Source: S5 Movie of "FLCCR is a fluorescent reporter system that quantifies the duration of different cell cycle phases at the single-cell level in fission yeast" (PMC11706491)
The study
The authors build a Schizosaccharomyces pombe strain carrying four fluorescent markers, so that cell cycle phases can be timed in single, unsynchronised cells. They test it in several mutants and use it to ask what the stress-activated MAP kinase Sty1 does in unstressed cells.

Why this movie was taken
It shows the reporter in cells with the sty1 gene deleted (sty1Δ), growing without added stress in minimal medium (EMM) at 30°C on a lectin-coated chamber. Magenta is mCherry-Pcn1 in the nucleus (punctate during S phase) and mCherry-RitC at the cell membrane. Cyan is Sid2-GFP, marking the spindle pole body and the division site. Green is SynCut3-mTagBFP2, nuclear in mitosis and cytoplasmic in S and G2. Single panel; each frame is a maximum projection of a 3 µm Airyscan confocal stack (0.75 µm steps), every 3 min for 10 h, with the clock in hours and minutes. Scale bar 10 µm.

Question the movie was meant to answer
How do cells without Sty1 grow and pass through the cell cycle, how long does each phase last, and what size do the cells reach?

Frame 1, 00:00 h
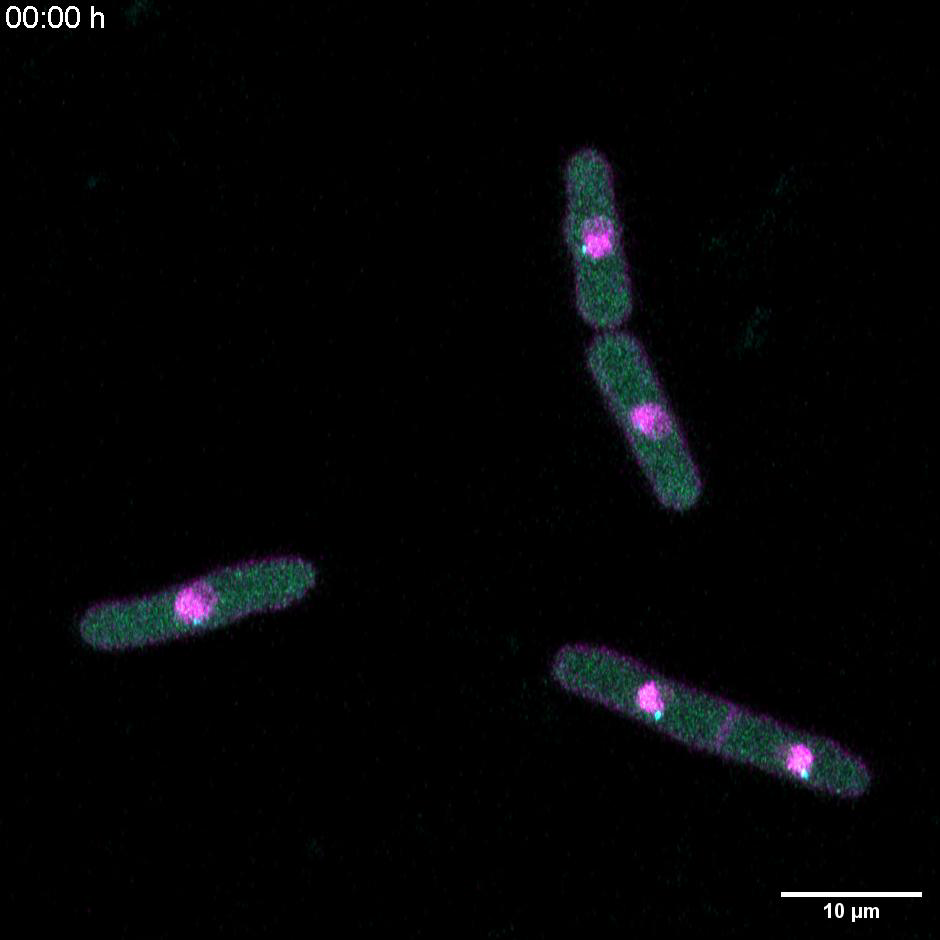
Fission yeast grows by extending its tips at near-constant width, then enters mitosis when Cdk1 is activated and divides across the middle. Spindle pole bodies organise the spindle, and the Sid2 kinase signals from them to the division site to drive ring constriction and septation. S phase normally begins around septation, so newborn cells are usually already in G2, the long growth phase. In other work, Sty1 promotes mitotic entry and its loss gives longer dividing cells (PMC6946801). The movie asks which phases change without Sty1 and what size results, with no added stress.

No cell is in mitosis now, since SynCut3 is cytoplasmic in all of them. The longest cell, about 24 µm against roughly 14–18 µm for dividing cells in this study's wild-type movie, has finished nuclear division: RitC-marked membrane spans its middle, and each daughter nucleus carries a Sid2-GFP spot at its pole body. Sid2 is no longer evident at the septum, so the ring has probably closed and the daughters await separation. Their compact, uneven Pcn1 could reflect S phase, but distinct foci are not clear. The end-to-end pair, each about 13 µm, are probably recently separated sisters; they and the lone 17 µm cell look like G2 cells, with Pcn1 filling the nucleus except a dimmer region, probably the nucleolus.

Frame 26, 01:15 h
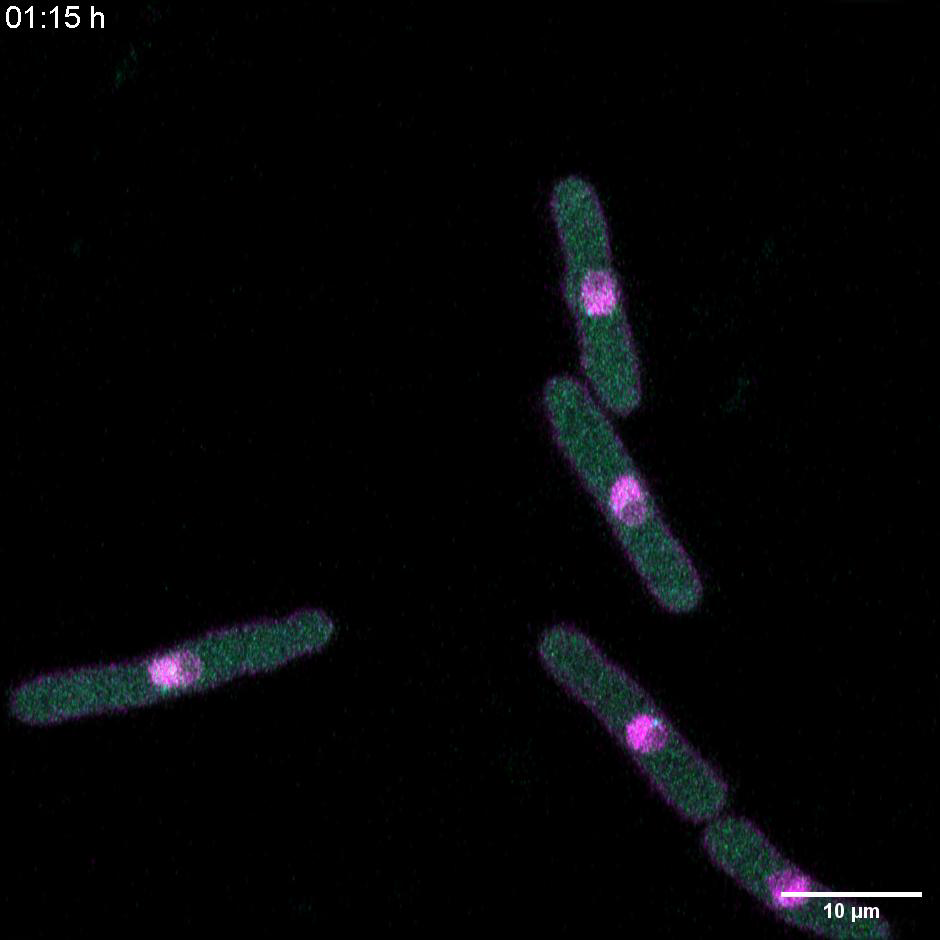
The two septated daughters completed cell separation between 00:12 and 00:24: once the wall joining them was cut, each new end rounded up and the pair bent at its hinge. Their nuclei enlarged as Pcn1 passed from a compact, clumpy pattern, most uneven around separation, to a smoother fill by about 00:51. This strengthens the earlier S-phase reading and suggests that replication ended after separation, although discrete foci remain hard to resolve. Sid2 at their pole bodies faded over the same time, as expected when septation signalling shuts off.

All the cells then mainly grew. The lone cell extended from about 17 to 23–24 µm and the end-to-end pair from about 13–14 to 17–19 µm, with nuclei kept near mid-cell, probably by microtubules. SynCut3 remains cytoplasmic and no spindle or new ring appears, so they are still in G2. The lone cell nearly matches the septated cell's length without entering mitosis, consistent with delayed Cdk1 activation while growth continues.

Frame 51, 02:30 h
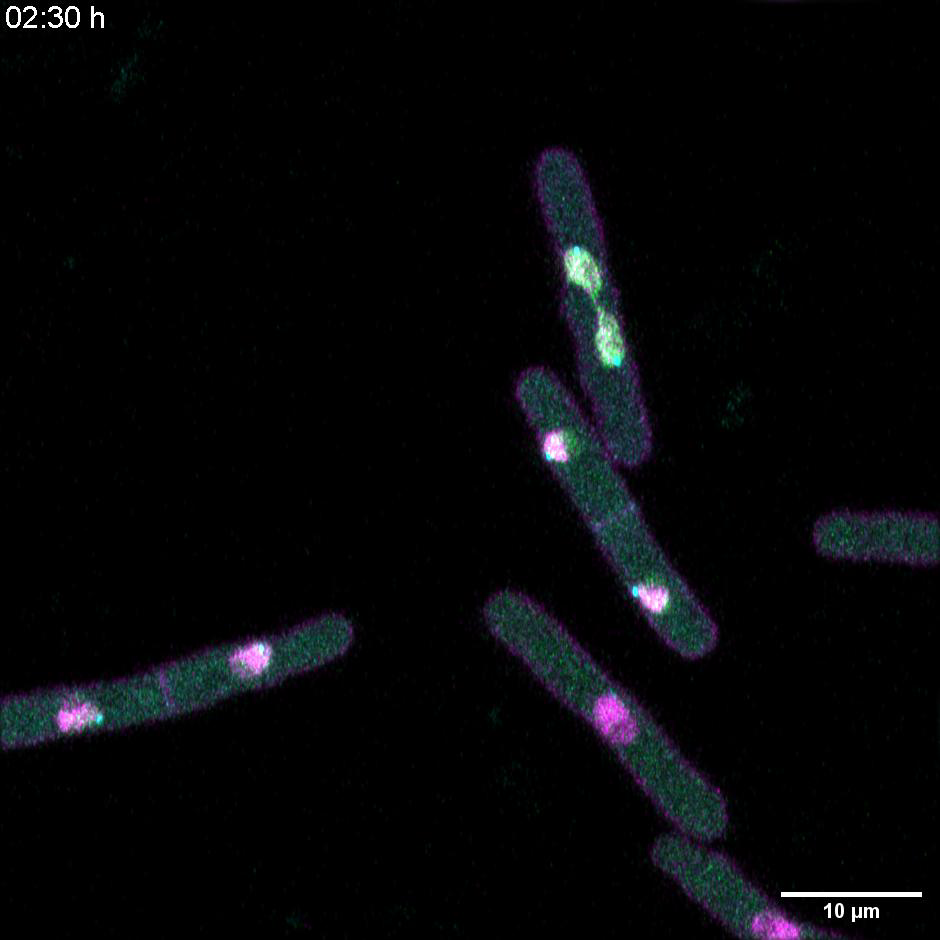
Cdk1 has now driven three cells into mitosis one after another, and two of them have already built a septum. SynCut3, imported when Cdk1 phosphorylates it, was filling the lone cell's nucleus by 01:42, the middle cell's by 02:00 and its upper neighbour's by 02:15. Sid2-GFP then marked pole bodies at opposite ends of each elongating nucleus, and the first two cells had two separate nuclei by 02:00 and 02:15. The upper cell is still in anaphase, its two nuclear masses joined by a thin bridge, as in closed mitosis.

In the first two cells SynCut3 has largely returned to the cytoplasm, by about 02:12 and 02:27, showing Cdk1 shut-off, and RitC-marked membrane crosses the middle. Sid2 stays bright at their pole bodies, consistent with active septation signalling. Their compact, uneven Pcn1 may mark the next S phase.

Nuclear SynCut3 lasts only about half an hour, so mitosis runs briskly. The middle and upper cells divide at about 24 µm and the lone cell at 26 µm or more, since one end has left the field. The extra length was therefore in place before mitosis began. The lower cell, already about 25 µm, is still in G2, so length at entry varies.

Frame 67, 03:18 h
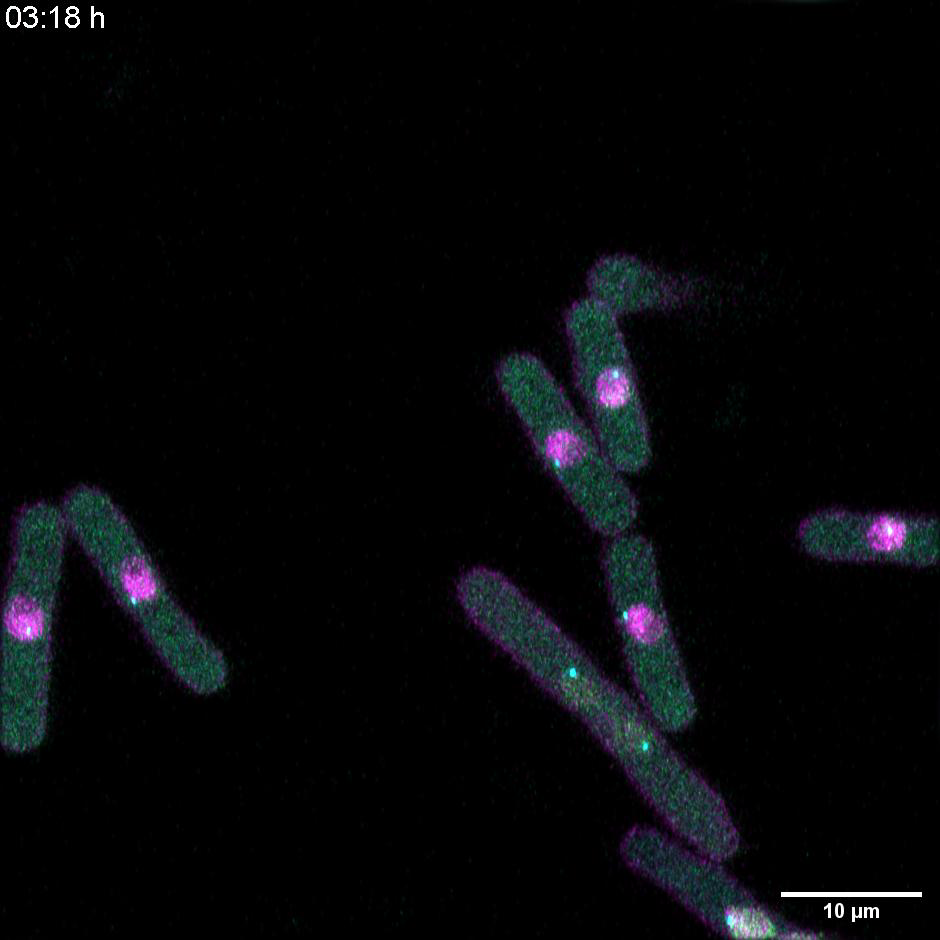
The three cells that had entered mitosis earlier have now completed division, and Cdk1 has started mitosis in the longer lower cell. In the upper cell, Sid2-marked pole bodies reached opposite halves by 02:39, membrane spanned the middle by 02:51, and the daughters began to hinge apart at 03:06, with rounded new ends by about 03:15. As septa were cut, some daughters tilted briefly out of the imaged slice. Pcn1 formed bright patches in the middle cell's daughters around their separation at 02:48–02:51, then smoothed, supporting S phase at this time and a return to G2.

The lower cell reached about 27–28 µm. SynCut3 entered its nucleus from 03:00, and its pole bodies are now about 7 µm apart, so the spindle is elongating. Between 03:03 and 03:06 its nucleus abruptly lost about half its Pcn1 signal while the cytoplasm gained mCherry. SynCut3 stayed enriched at first but never reached the level seen in the other mitotic nuclei, and it is now faint too. Loss of both proteins in three minutes suggests that nuclear contents leaked through a damaged envelope, although the break itself is not visible. The bottom cell now has nuclear SynCut3 too, and its Pcn1 stays nuclear.

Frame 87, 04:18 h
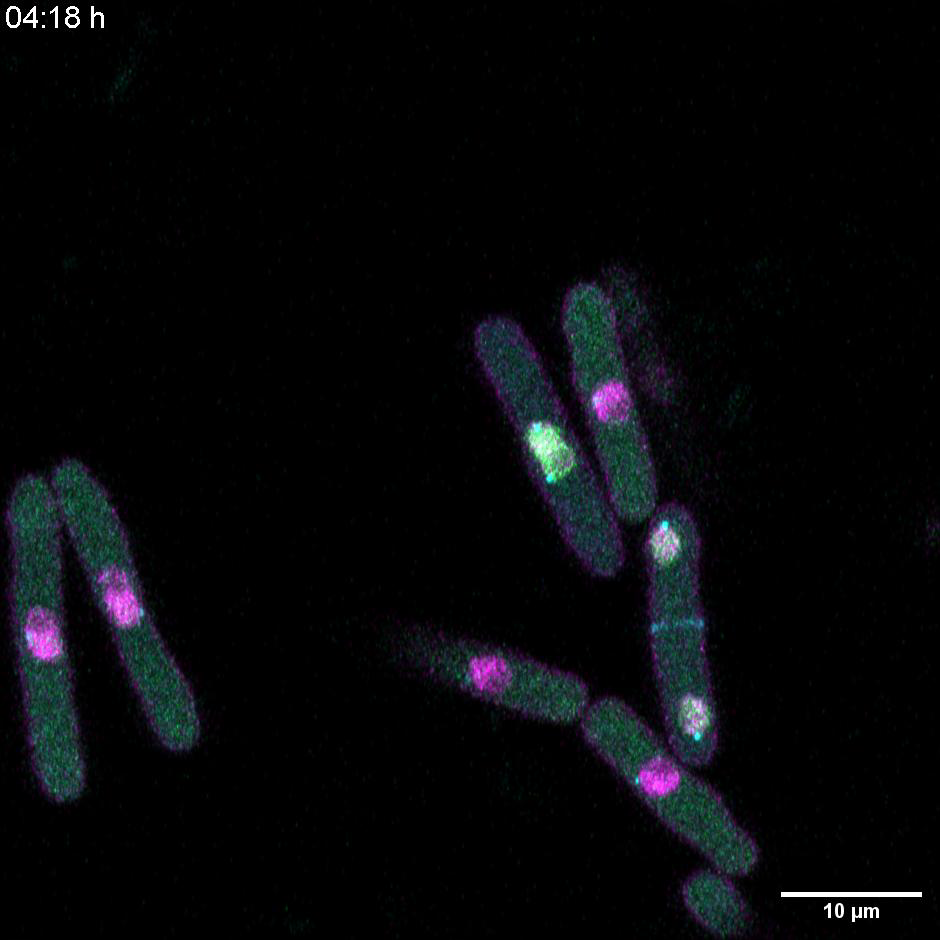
The lower cell's nuclear compartment has recovered: Pcn1 re-accumulated beside both pole bodies by 03:27 and filled compact nuclei by 03:39. This favours a transient envelope breach that resealed, though the break itself is not visible. The cell still built its septum by 03:39 and its daughters had separated by 04:09. Their Pcn1 changed from compact and clumpy to larger and smoother, consistent with S phase around septation and then G2.

Cdk1 has already driven the middle cell's two daughters into mitosis, about two hours after their mother's. The lower one gained nuclear SynCut3 by 03:57, was in anaphase at 04:09, and now carries its nuclei near the tips, with Sid2 at the division site. Its sister has a short spindle. Both retain Pcn1 and SynCut3 in their nuclei, so leakage is not general.

These sisters are only about 18–20 µm long, while the lone cell's daughters remain in G2 at 22–23 µm. Size at mitotic entry therefore varies widely, perhaps through uneven timing of Cdk1 activation.

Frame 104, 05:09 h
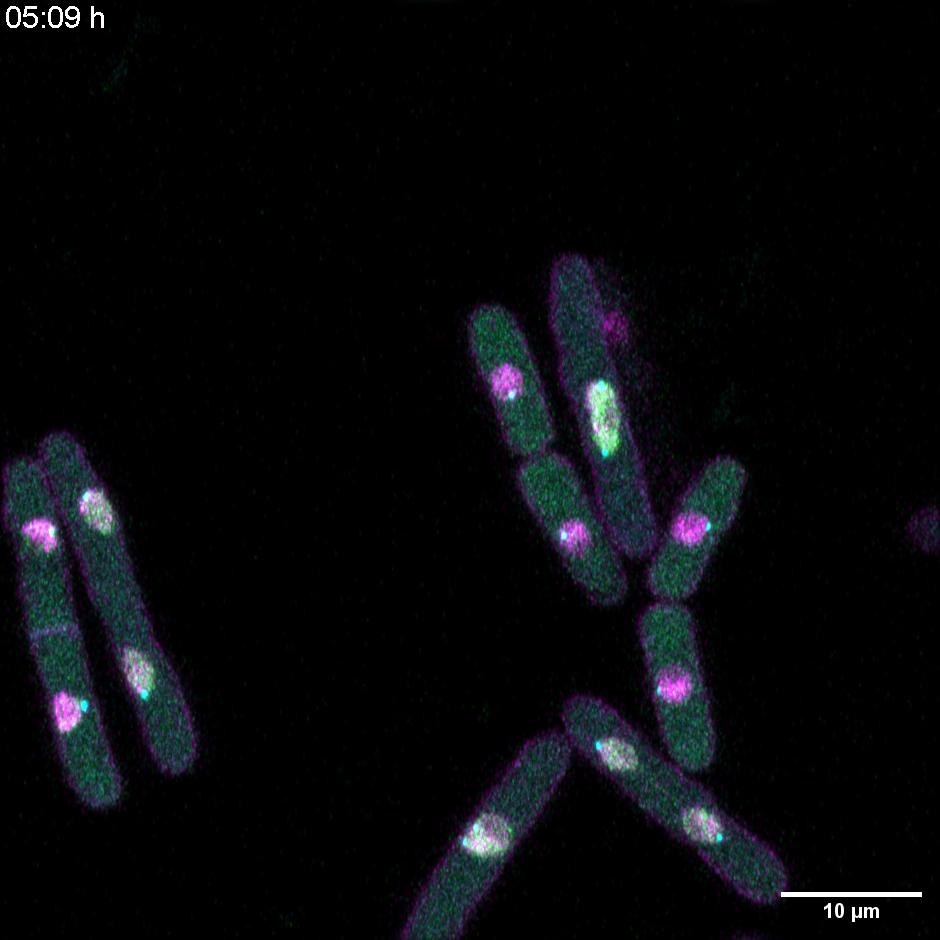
Cdk1 has now pushed most of the second generation into mitosis. The lone cell's daughters entered in turn at about 25 µm: one had nuclear SynCut3 by 04:33, anaphase nuclei by 04:48 and now a septum, while its sister followed about 15 minutes later and is still in late anaphase. The upper cell's daughter imported SynCut3 by 05:00, at about 22 µm, and its pole bodies are moving apart.

The first of the lone cell's daughters repeated the leak seen in its neighbour's mother: between 04:42 and 04:45, as its nucleus stretched, Pcn1 dropped by about a third, SynCut3 fell too and the cytoplasm gained mCherry. Both nuclei had refilled with Pcn1 by about 05:00, so the barrier was probably restored. The lower cell's daughters were not visibly harmed by the earlier leak. One went from nuclear SynCut3 at 04:51 to separated nuclei now, at 20–21 µm, keeping Pcn1 and SynCut3 inside; the other has just imported SynCut3.

From mother to daughter entry takes about two hours in the middle and lower families, but about 2 h 45 min to 3 h in the others. Mitosis stays brisk, so G2 probably absorbs much of the difference.

The middle cell's granddaughters have separated at 11–12 µm. Their Pcn1 went from clumpy to smoother, again consistent with S phase around septation.

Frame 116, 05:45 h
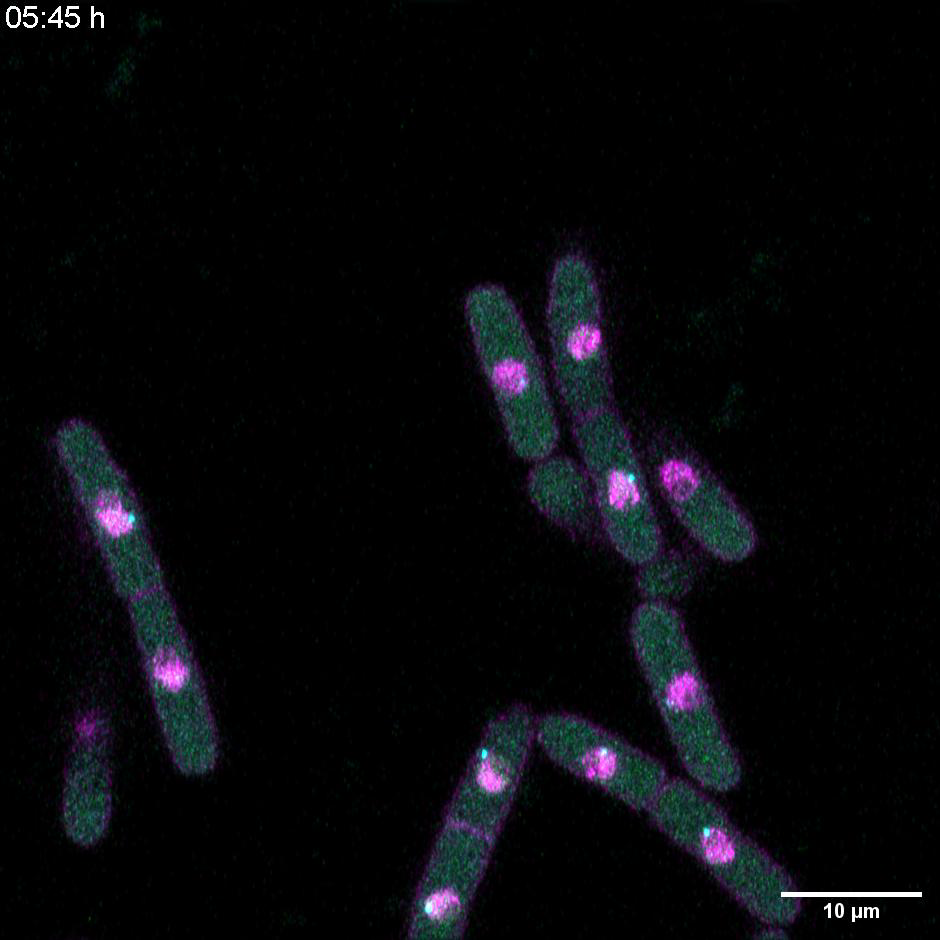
All four dividing second-generation cells in view have shut off Cdk1 and built septa, so the colony now mixes S phase at septation with early G2. SynCut3 left the lone cell's second daughter by 05:15 and the lower family's two cells by about 05:21 and 05:33. In the upper cell's daughter and the later lower cell it stayed nuclear for only about 25 minutes. This supports a brisk mitosis in both families despite different lengths, near 26 µm in the lone family and 22 µm in the upper one.

Sid2 marked the division site as RitC-labelled membrane closed across it. Its pole-body spots then persisted unevenly, perhaps as septation signalling faded or poles tilted away. Pcn1 is compact and clumpy in most septated daughters, again consistent with S phase.

The lone family's first septated pair came apart between 05:21 and 05:27, and the earlier lower pair is starting to hinge. Two middle-family granddaughters have grown to 13–14 µm in G2. A cell that swung into view by 05:39 is probably a newly freed, previously tilted daughter, lineage uncertain.

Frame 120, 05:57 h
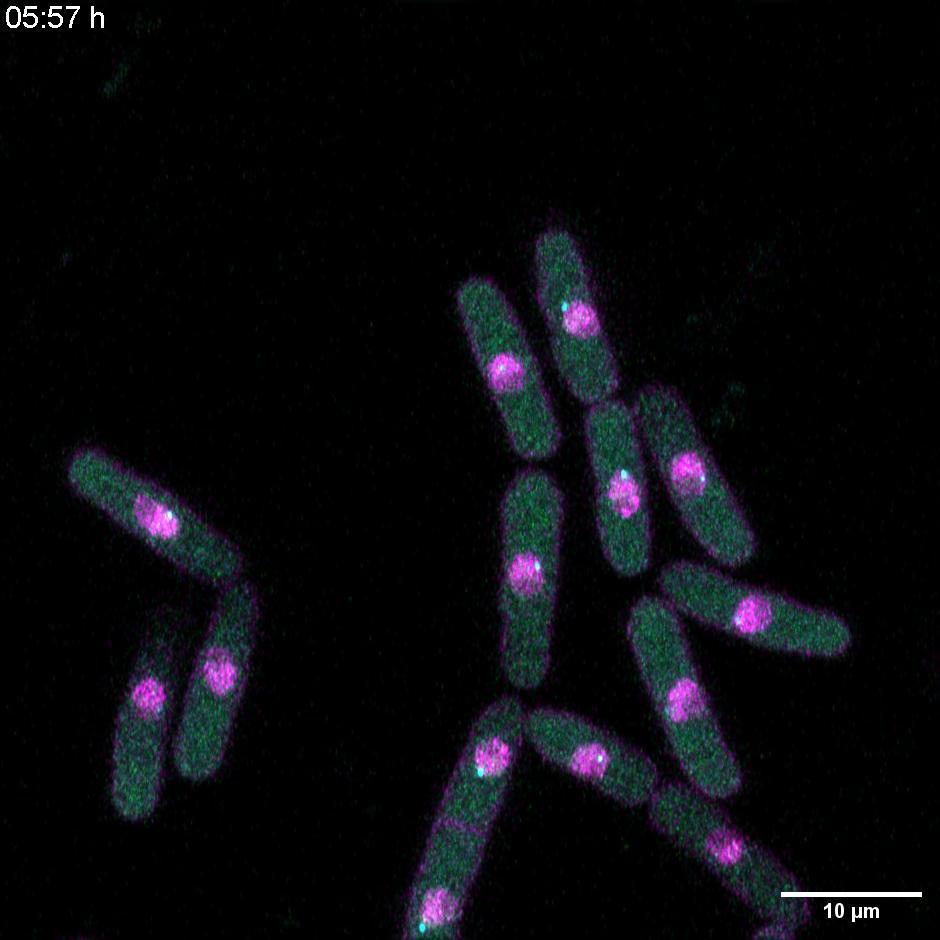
Cell separation, in which the septum is cut and the daughters come apart, now dominates: three of the four second-generation septated pairs are parting. Their daughters round up new ends and hinge away, the upper family's pair by 05:51 and the lone family's between about 05:48 and 05:57, roughly 25–40 minutes after SynCut3 left their nuclei. The earlier lower pair is also notched and hinging. The later lower pair still has a RitC-marked septum and bright Sid2 at both pole bodies, consistent with septation signalling not yet being off. In other work wall-digesting enzymes cut the septum, which the markers here do not report.

Size differences pass to the newborns: about 14–15 µm in the lone family, as long as the shorter dividing cells in this study's wild-type movie, but only about 12–13 µm in the upper one. Pcn1 remains uneven in some daughters and is smoother in others, so S phase is probably ending at different times.

Two tilted cells, about 15–16 µm long, lay flat by 05:51, probably as separation relieved crowding. With SynCut3 cytoplasmic everywhere, no cell is in mitosis.

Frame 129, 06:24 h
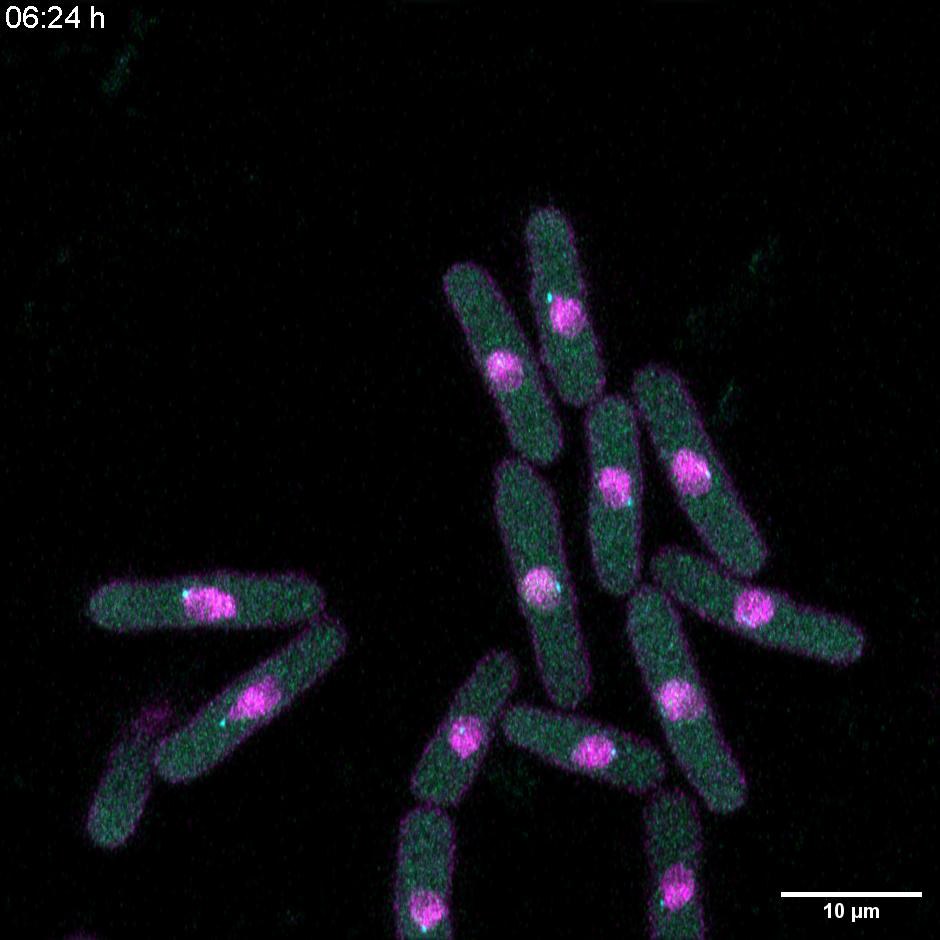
The colony is now almost wholly in G2, adding length while Cdk1 stays low: SynCut3 is cytoplasmic in every clearly imaged cell, with no spindle or new division-site Sid2. Flat-lying cells extended by roughly 1.5–2.5 µm in 27 minutes, the longest from about 16 to 18 µm. In this study's wild-type movie cells divide at about 14–18 µm, so the longest G2 cells here have only just reached the upper end of that range; whether they will overshoot it as their mothers did is not yet clear.

The later lower pair cut its septum and parted by about 06:12, some 40 minutes after SynCut3 left its nuclei, slightly later than other pairs. Its pole-body Sid2 dimmed and clumpy Pcn1 became smoother, again consistent with septation signalling and S phase ending.

One left-hand cell's fading nucleus reflects tilting out of the stack, not Pcn1 loss.

